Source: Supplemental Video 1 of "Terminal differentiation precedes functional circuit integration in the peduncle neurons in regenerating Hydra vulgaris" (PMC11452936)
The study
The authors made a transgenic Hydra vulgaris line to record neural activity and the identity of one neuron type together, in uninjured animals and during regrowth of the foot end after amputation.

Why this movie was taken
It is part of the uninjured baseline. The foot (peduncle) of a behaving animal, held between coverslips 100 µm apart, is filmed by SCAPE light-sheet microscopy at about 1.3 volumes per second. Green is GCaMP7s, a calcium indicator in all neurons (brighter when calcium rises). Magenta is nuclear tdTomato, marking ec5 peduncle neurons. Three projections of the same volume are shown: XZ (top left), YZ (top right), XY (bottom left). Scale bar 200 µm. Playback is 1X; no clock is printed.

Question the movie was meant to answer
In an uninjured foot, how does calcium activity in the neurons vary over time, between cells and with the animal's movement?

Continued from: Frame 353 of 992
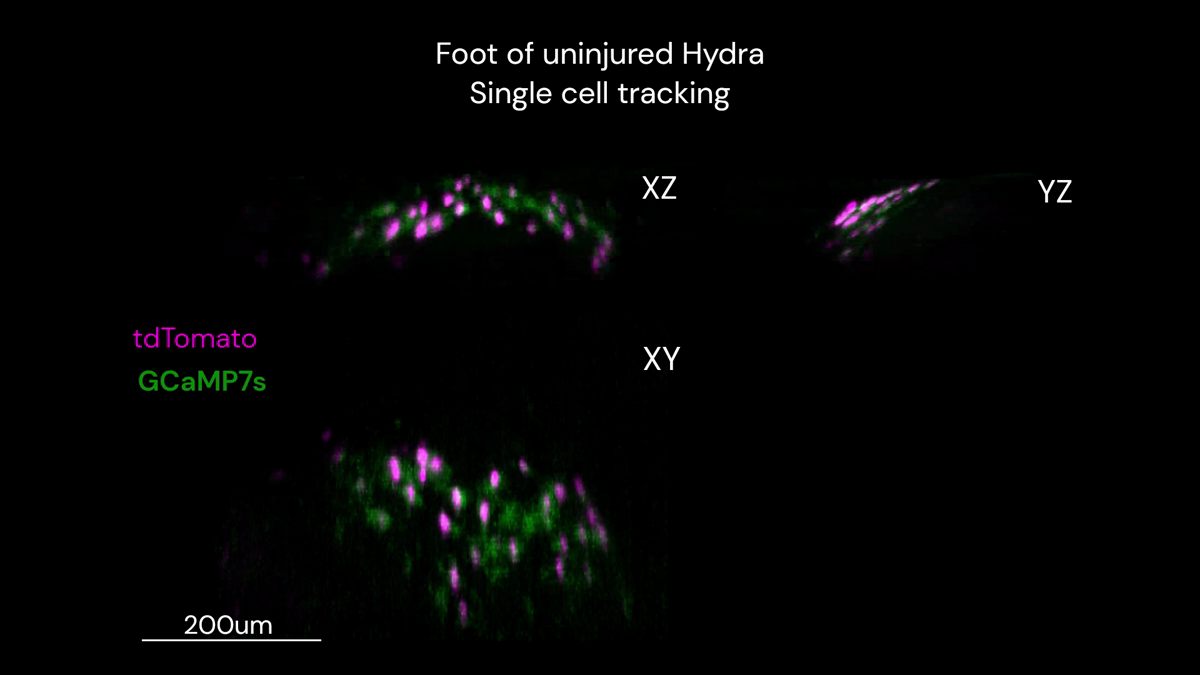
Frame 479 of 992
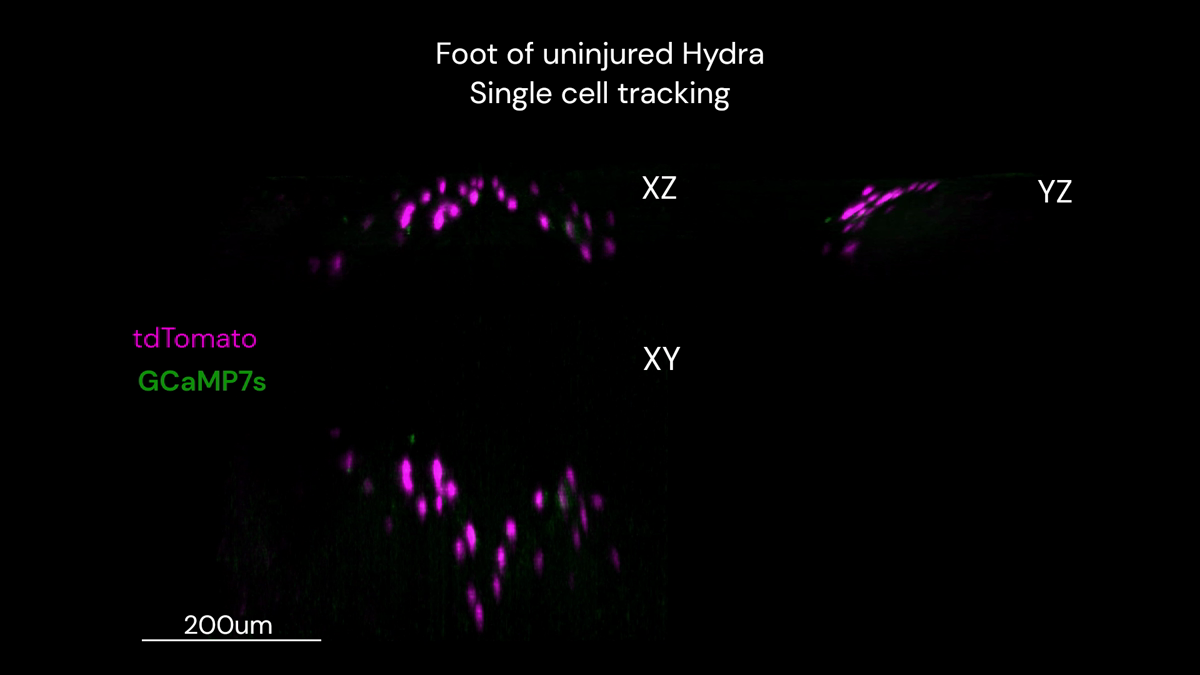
The contraction burst continues as a train of weaker pulses, then ends, and the foot re-extends for good only after calcium has largely fallen. After the preceding pulse, GCaMP7s rises abruptly at least five more times across most of the net, each within a single volume and separated by about four to seven volumes, with decay between. Spikes every 2-3 s are typical of ec5 bursts in other work (PMC8144215), so this is a volley of discharges rather than one sustained rise.

The foot does not simply retract. It first draws in another 20-40 µm, then slips back out by roughly as much while calcium ebbs, and draws in again by about 50-70 µm from the third of these pulses onward, with the notch deepening. At one pulse calcium rises while the nuclei are still moving outward, and retraction appears only in the next volume, so calcium can lead muscle shortening here, although this does not show that ec5 is the driver.

Calcium then fades while the sheet is still folded, and central and distal nuclei return about 30-35 µm toward the foot end as YZ reopens. The decline is uneven: an ec5 cell on one flank keeps faint signal longest. Two tdTomato-negative cells also light up mid-burst, one flashing briefly near the foot end and one, elongated and nearer the body, staying lit between pulses, and a tiny spot appears near the foot end as the net quiets. These are probably non-ec5 neurons.

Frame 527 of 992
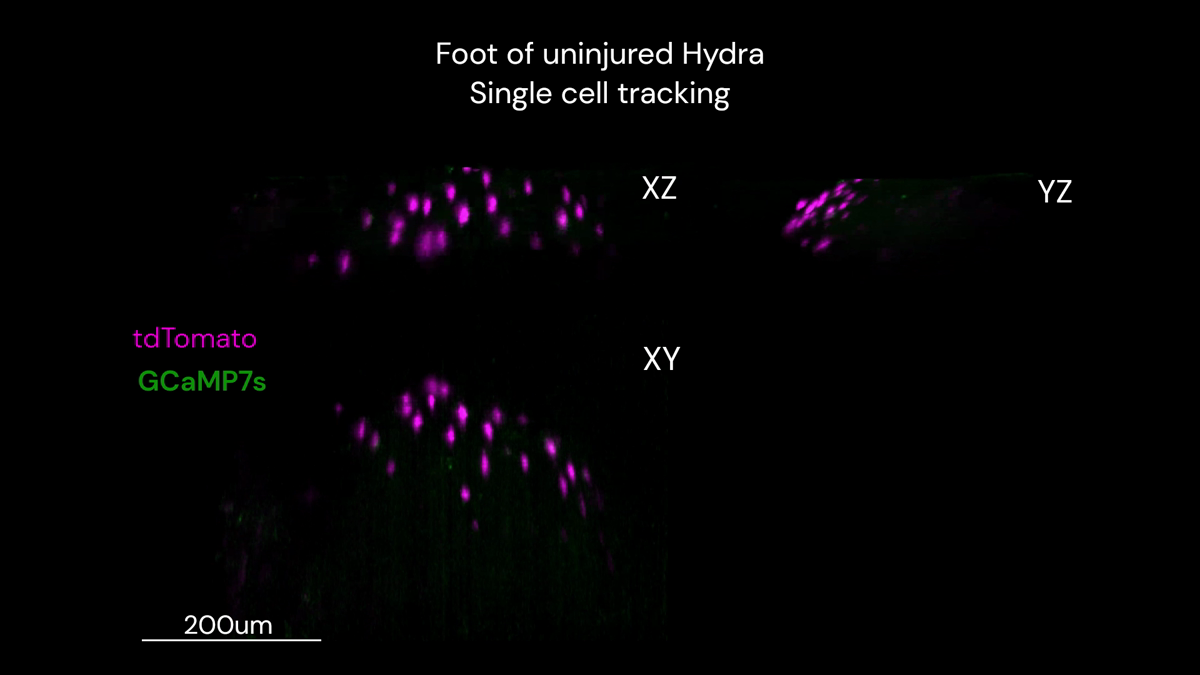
The foot re-extends while most of its neurons stay quiet, recovering from the contraction burst much as it did after the earlier contraction. The notch nuclei advance about 135 µm toward the foot end, the most distal ec5 nuclei about 80-95 µm and the flanks only about 30-55 µm, so the notch fills and the rounded end returns. Because tissue farther up gains on the distal cells, the centre is being pushed out and unfolded rather than stretched along its length. Lengthening of the column outside this view could do this, reversing the earlier pull from above. YZ also shows the nuclei separating in depth, so tilting probably contributes.

The flank ec5 cell noted earlier keeps faint GCaMP7s through most of the extension, fading only at the end, and an ec5 cell on the other flank is also faintly visible midway. Their weak signal could be slow calcium decay or independent activity. The tiny tdTomato-negative spot soon disappears, and another flashes briefly beside the notch, probably scattered non-ec5 activity. No ec5-wide rise accompanies this movement.

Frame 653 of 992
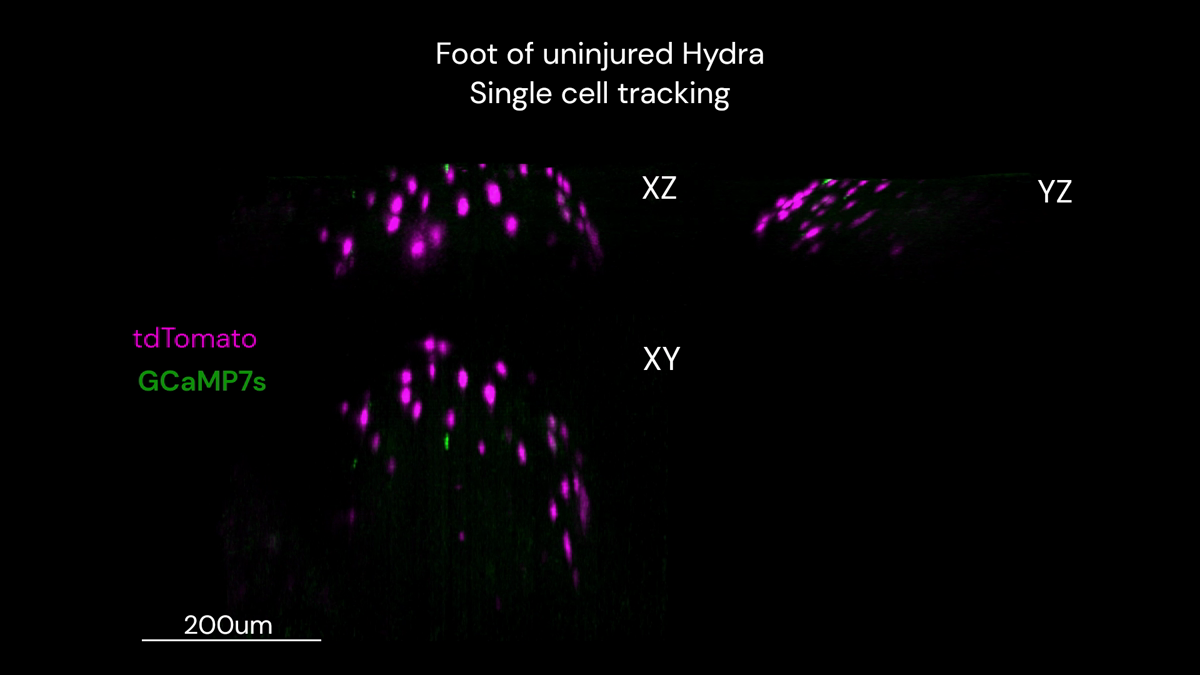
The foot completes its re-extension, then nearly stops and lengthens mainly farther up the peduncle, while isolated neurons fire without recruiting the ec5 group. The distal ec5 nuclei advance about 45 µm, mostly early, then plateau. Nuclei farther up the central sheet first follow, then drift back toward the body, and one flank moves inward and about 25-30 µm the same way. The sheet is therefore stretched, not just pushed out as before, resembling the earlier slow elongation. Waning ectodermal tension, with or without endodermal circular muscle, could produce this.

During the plateau, two elongated tdTomato-negative cells up one flank brighten together and are soon dark again. They lie near the surface, so they are probably ectodermal neurons, perhaps of one circuit; in other work the ectodermal RP1 network is active during elongation, but one coincidence cannot identify it. A third such cell beside the central ec5 nuclei lights up, fades and returns brighter, suggesting repeated firing. One flank ec5 cell keeps faint GCaMP7s, but no shared ec5 rise appears.

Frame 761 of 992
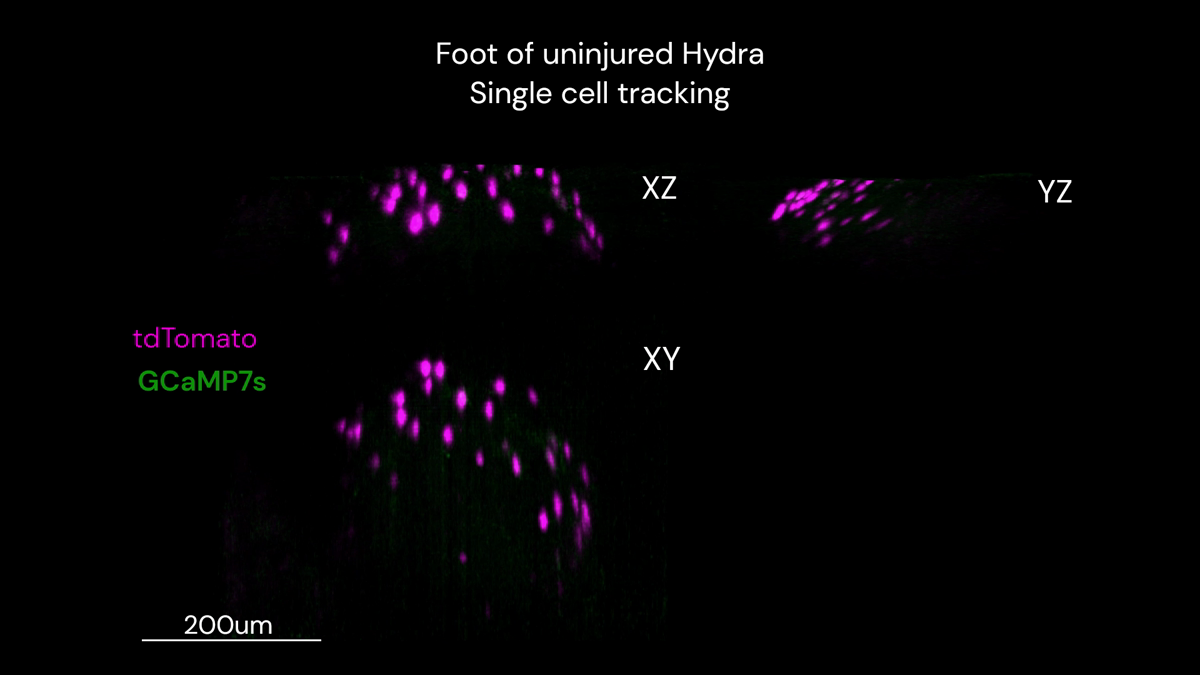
The foot reverses its elongation slowly and without a full ec5 burst, but weak ec5 activity accompanies the retreat twice. Distal ec5 nuclei move about 20 µm toward the body, nearly pause, then retreat another 5-8 µm. Nuclei farther up the central sheet follow by about 12-25 µm, so only modest shortening accompanies the shared displacement. The distal cells also come to lie closer to the surface, so tilting contributes. Slight tonic contraction of ectodermal muscle, or a pull from higher in the column, could produce this.

Early in the retreat, a faint diffuse GCaMP7s patch appears between the central ec5 cells and one flank, where it overlaps one or two ec5 nuclei. The retreat has already begun, and quickens afterwards. As movement nearly pauses the patch fades, though a trace persists on the flank. Late in the interval a second faint rise appears within one volume in more than half of the ec5 nuclei, strongest in a distal central cell and the same flank, and the final small retreat quickens over the next few volumes. These resemble the weak shared rises seen during the earlier elongation and suggest feeble recruitment of the circuit rather than silence. The tdTomato-negative cell beside the central ec5 nuclei dims to near-darkness, ending its repeated activity as elongation stops; one coincidence cannot link the two.

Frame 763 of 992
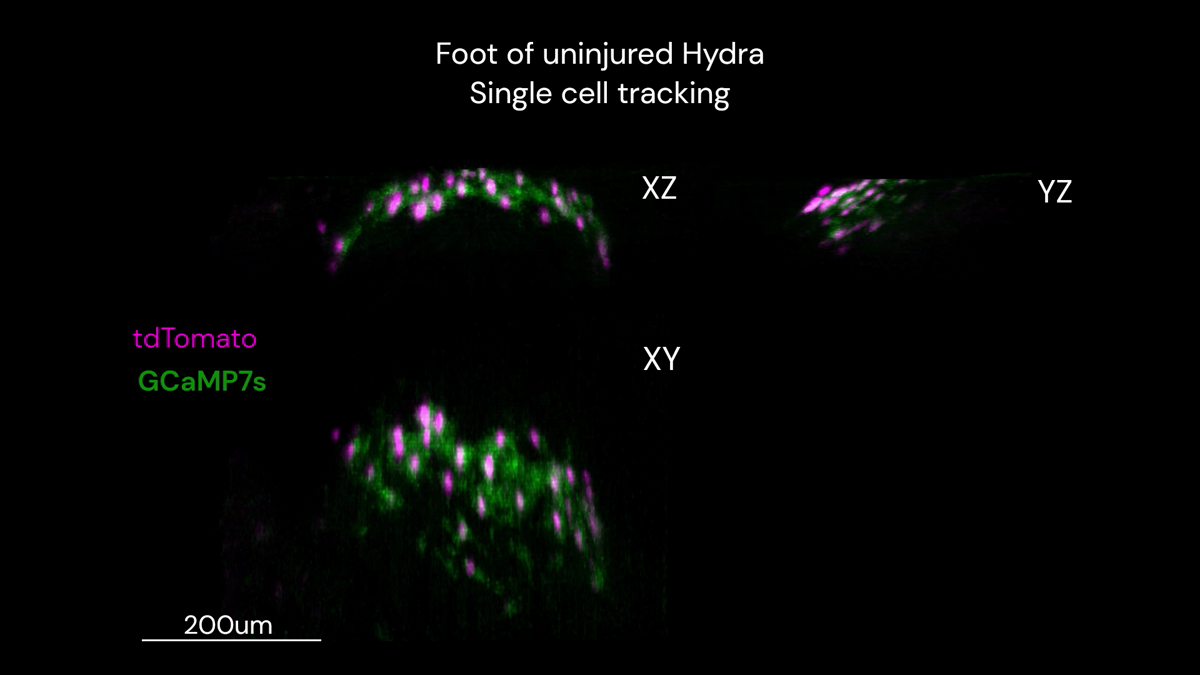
The ec5 network fires almost in unison again as the foot contracts, so the synchronized discharge is a recurring state of this net. Within two movie frames GCaMP7s goes from near-dark to strong over most ec5 nuclei and the patches between them, with further patches up the peduncle lacking tdTomato, probably neurites or non-ec5 neurons. In XZ the signal follows the arch of ec5 nuclei while the interior stays dark, which fits activity mainly in the ectodermal net. A few flank nuclei again show little.

Distal ec5 nuclei retreat about 50-65 µm toward the body, but a nucleus farther up the central sheet moves only about 12 µm and one flank about 10-20 µm. The sheet shortens steeply and the flanks spread slightly, as contracting longitudinal ectodermal muscle would produce. Calcium and movement again appear together, so their order is unresolved.

Both abrupt burst onsets followed, within about four or five volumes (3-4 s), a weak shared ec5 rise and a small retraction. Weak early recruitment of the circuit could build toward the full discharge, but similar weak rises during the earlier elongation led to no burst, so two cases cannot establish this.

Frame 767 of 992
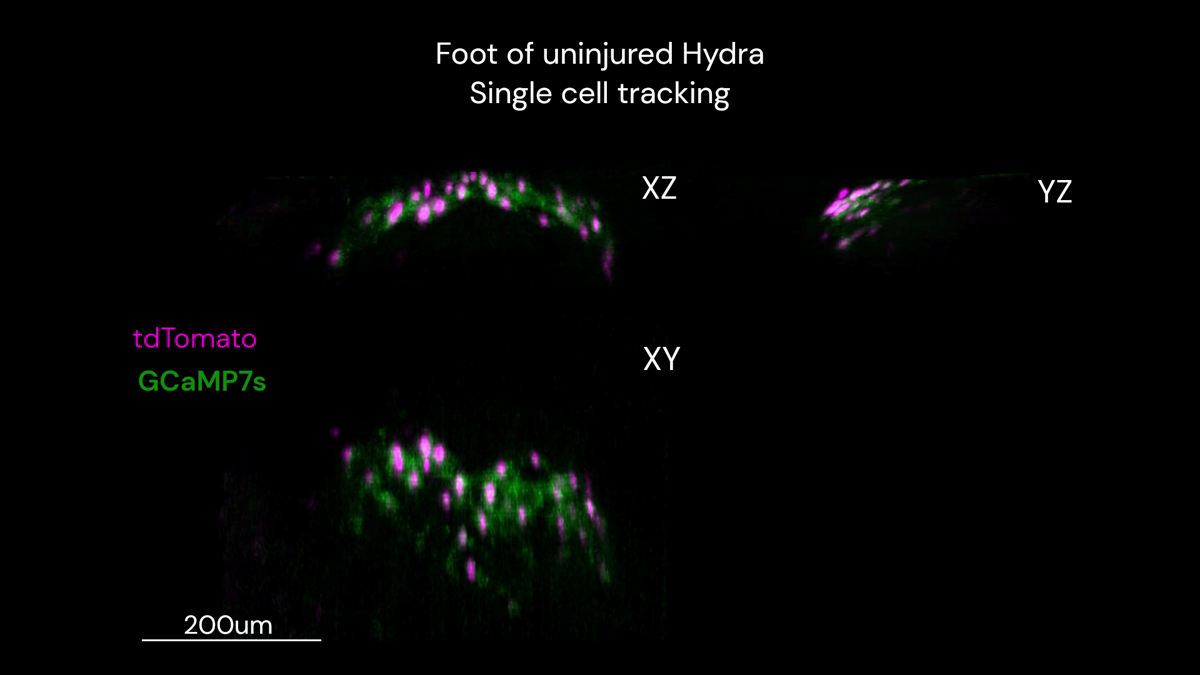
The contraction continues without any further rise in calcium, repeating the earlier pattern in which muscle keeps shortening after the net has discharged. GCaMP7s stays high over many ec5 nuclei and the patches between them but weakens in places, mainly up the peduncle and on one flank, even though the central sheet is more crowded. The discharge has probably passed its peak, with slow indicator decay or closely spaced spikes holding the signal up.

Distal ec5 nuclei retreat about another 30-35 µm toward the body, mid-sheet nuclei about 15-20 µm, and the uppermost central nucleus hardly moves, as do the flanks. The central sheet thus loses nearly a fifth of its length, and YZ becomes more compact, so muscle within the foot is probably shortening against nearly stationary tissue above.

Unlike in the first burst, more of the movement so far came with the calcium jump than after it. That may reflect when the volume was sampled rather than a different muscle response.

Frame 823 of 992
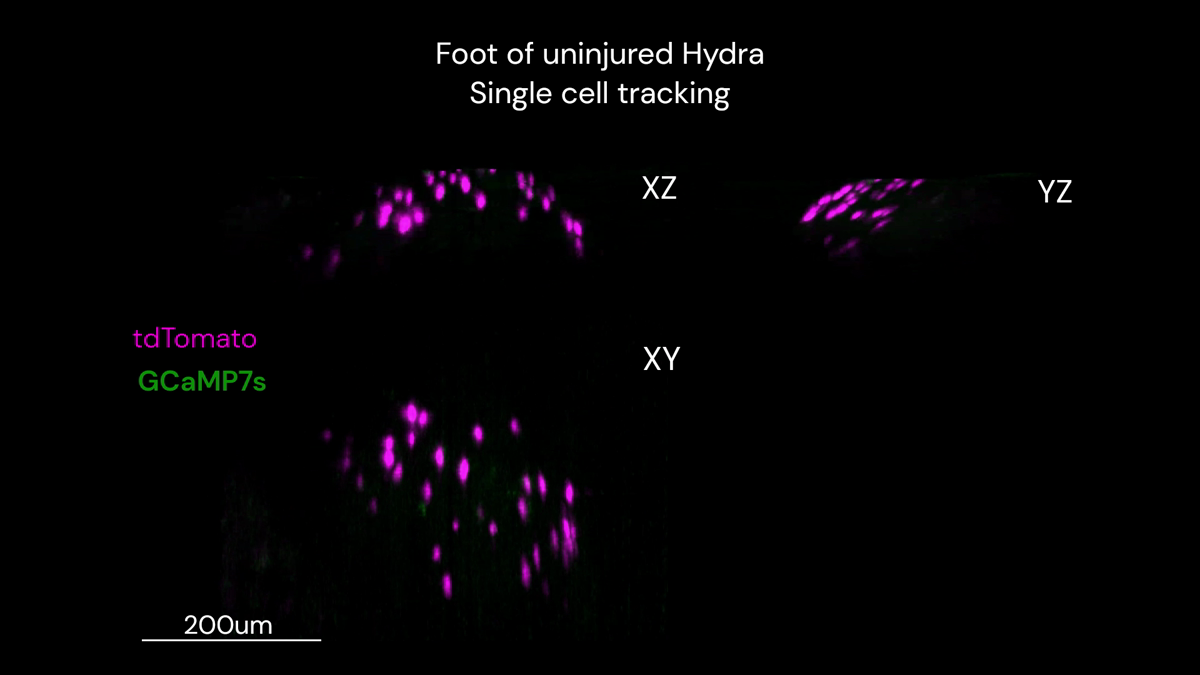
The net returns to rest after what looks like a single strong pulse, and the foot soon starts to re-lengthen. GCaMP7s declines across the sheet without the clear rebrightenings seen in the longer burst; the fall merely stalls for about one volume, which could be a very weak second discharge, and nears darkness about midway. A central patch and one flank ec5 cell keep faint signal longest, so recovery is again uneven.

Lengthening begins while calcium is still falling, so relaxation lags less than after the earlier contractions, perhaps because one discharge builds less sustained force. Distal ec5 nuclei advance about 35-40 µm, slowing around the stall. The upper central nuclei move about 15-20 µm toward the body, mostly early, and turn back later. The central sheet therefore stretches by over a third as one flank moves inward, which fits relaxing longitudinal muscle, with recoil or endodermal circular muscle possibly helping. A sideways shift suggests some rolling.

A tiny tdTomato-negative spot beyond the distal ec5 cells travels with the tissue, then fades. A similar spot followed the previous burst, so it may be a recurrent non-ec5 neuron, though its identity is uncertain.

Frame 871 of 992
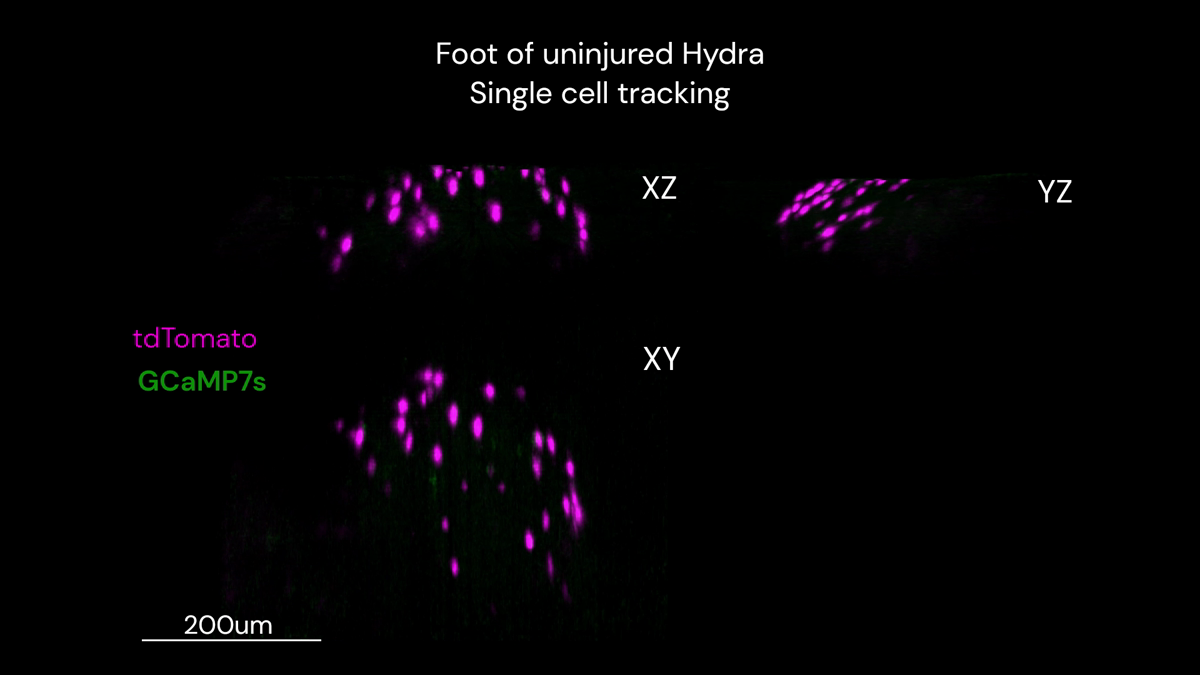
The foot keeps re-lengthening while the ec5 net stays quiet, but the extension now reaches tissue farther up the peduncle. Distal and mid-sheet ec5 nuclei advance about 40-50 µm toward the foot end at a fairly steady pace. The upper central nuclei, which had been drifting toward the body, reverse and follow by about 20-30 µm. The sheet stretches only by about a tenth, so the column above, outside this view, is probably lengthening too and pushing the foot outward.

The foot also seems to roll about its long axis. One flank moves inward and nearer the surface, and its nuclei brighten, while the other flank barely shifts sideways. The most distal pair sinks deeper and dims. The sideways shift seen earlier supports this.

A small tdTomato-negative spot beside a central ec5 nucleus travels with the tissue, brightens midway and then dims, probably a non-ec5 neuron or neurite with its own activity. One flank ec5 cell keeps faint, variable GCaMP7s, but no shared rise accompanies extension.

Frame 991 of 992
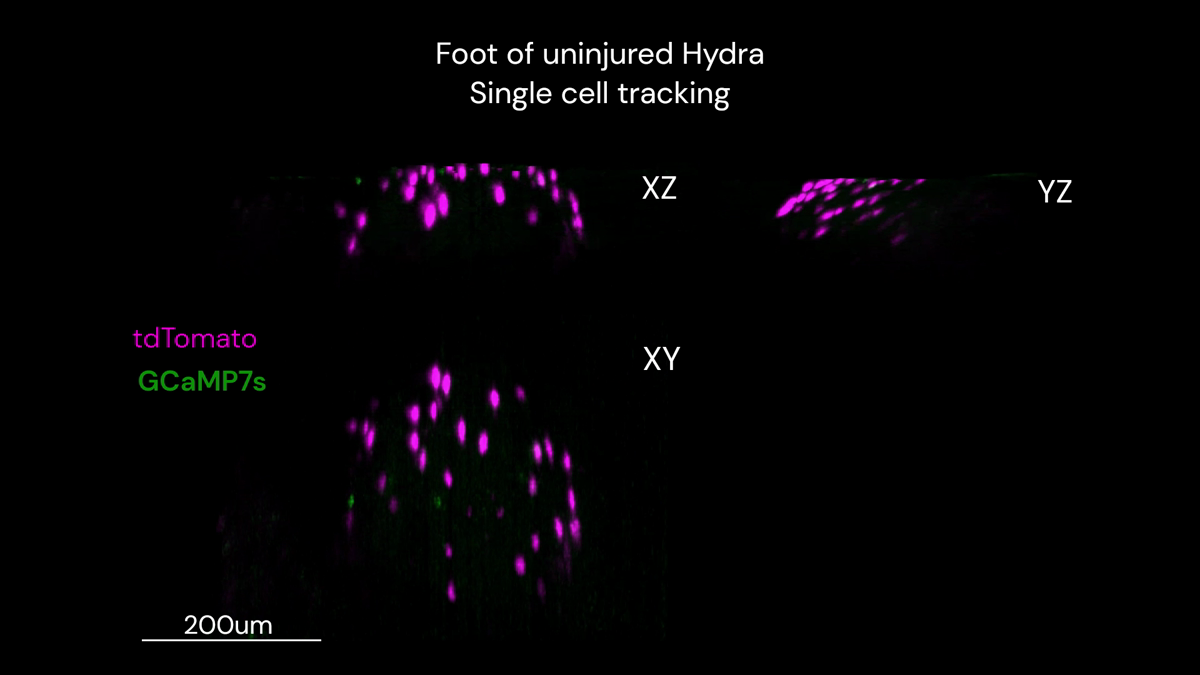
The foot stops extending outward and stretches slowly toward the body, with the ec5 net near rest to the end of the movie. Distal ec5 nuclei advance slightly, then slip back and hold almost where they started, while upper central nuclei move about 25-30 µm toward the body. The central sheet lengthens by about a tenth as one flank moves inward, resembling the earlier slow elongations, which relaxing longitudinal muscle or squeezing endodermal circular muscle could produce. That flank and the distal pair also rise nearer the surface, and the pair brightens, so tilting or rolling contributes.

As the upper tissue starts to shift, a compact tdTomato-negative spot appears on the inward-moving flank and persists. It lies near the surface, shallower than nearby ec5 nuclei, so it is probably an ectodermal non-ec5 neuron. The spot beside the central ec5 nuclei also reappears late, supporting intermittent activity. No shared ec5 rise occurs, so in this movie strong ec5 synchrony accompanies contraction, weak shared rises accompany stalls or small retractions, and scattered tdTomato-negative activity continues during elongation.

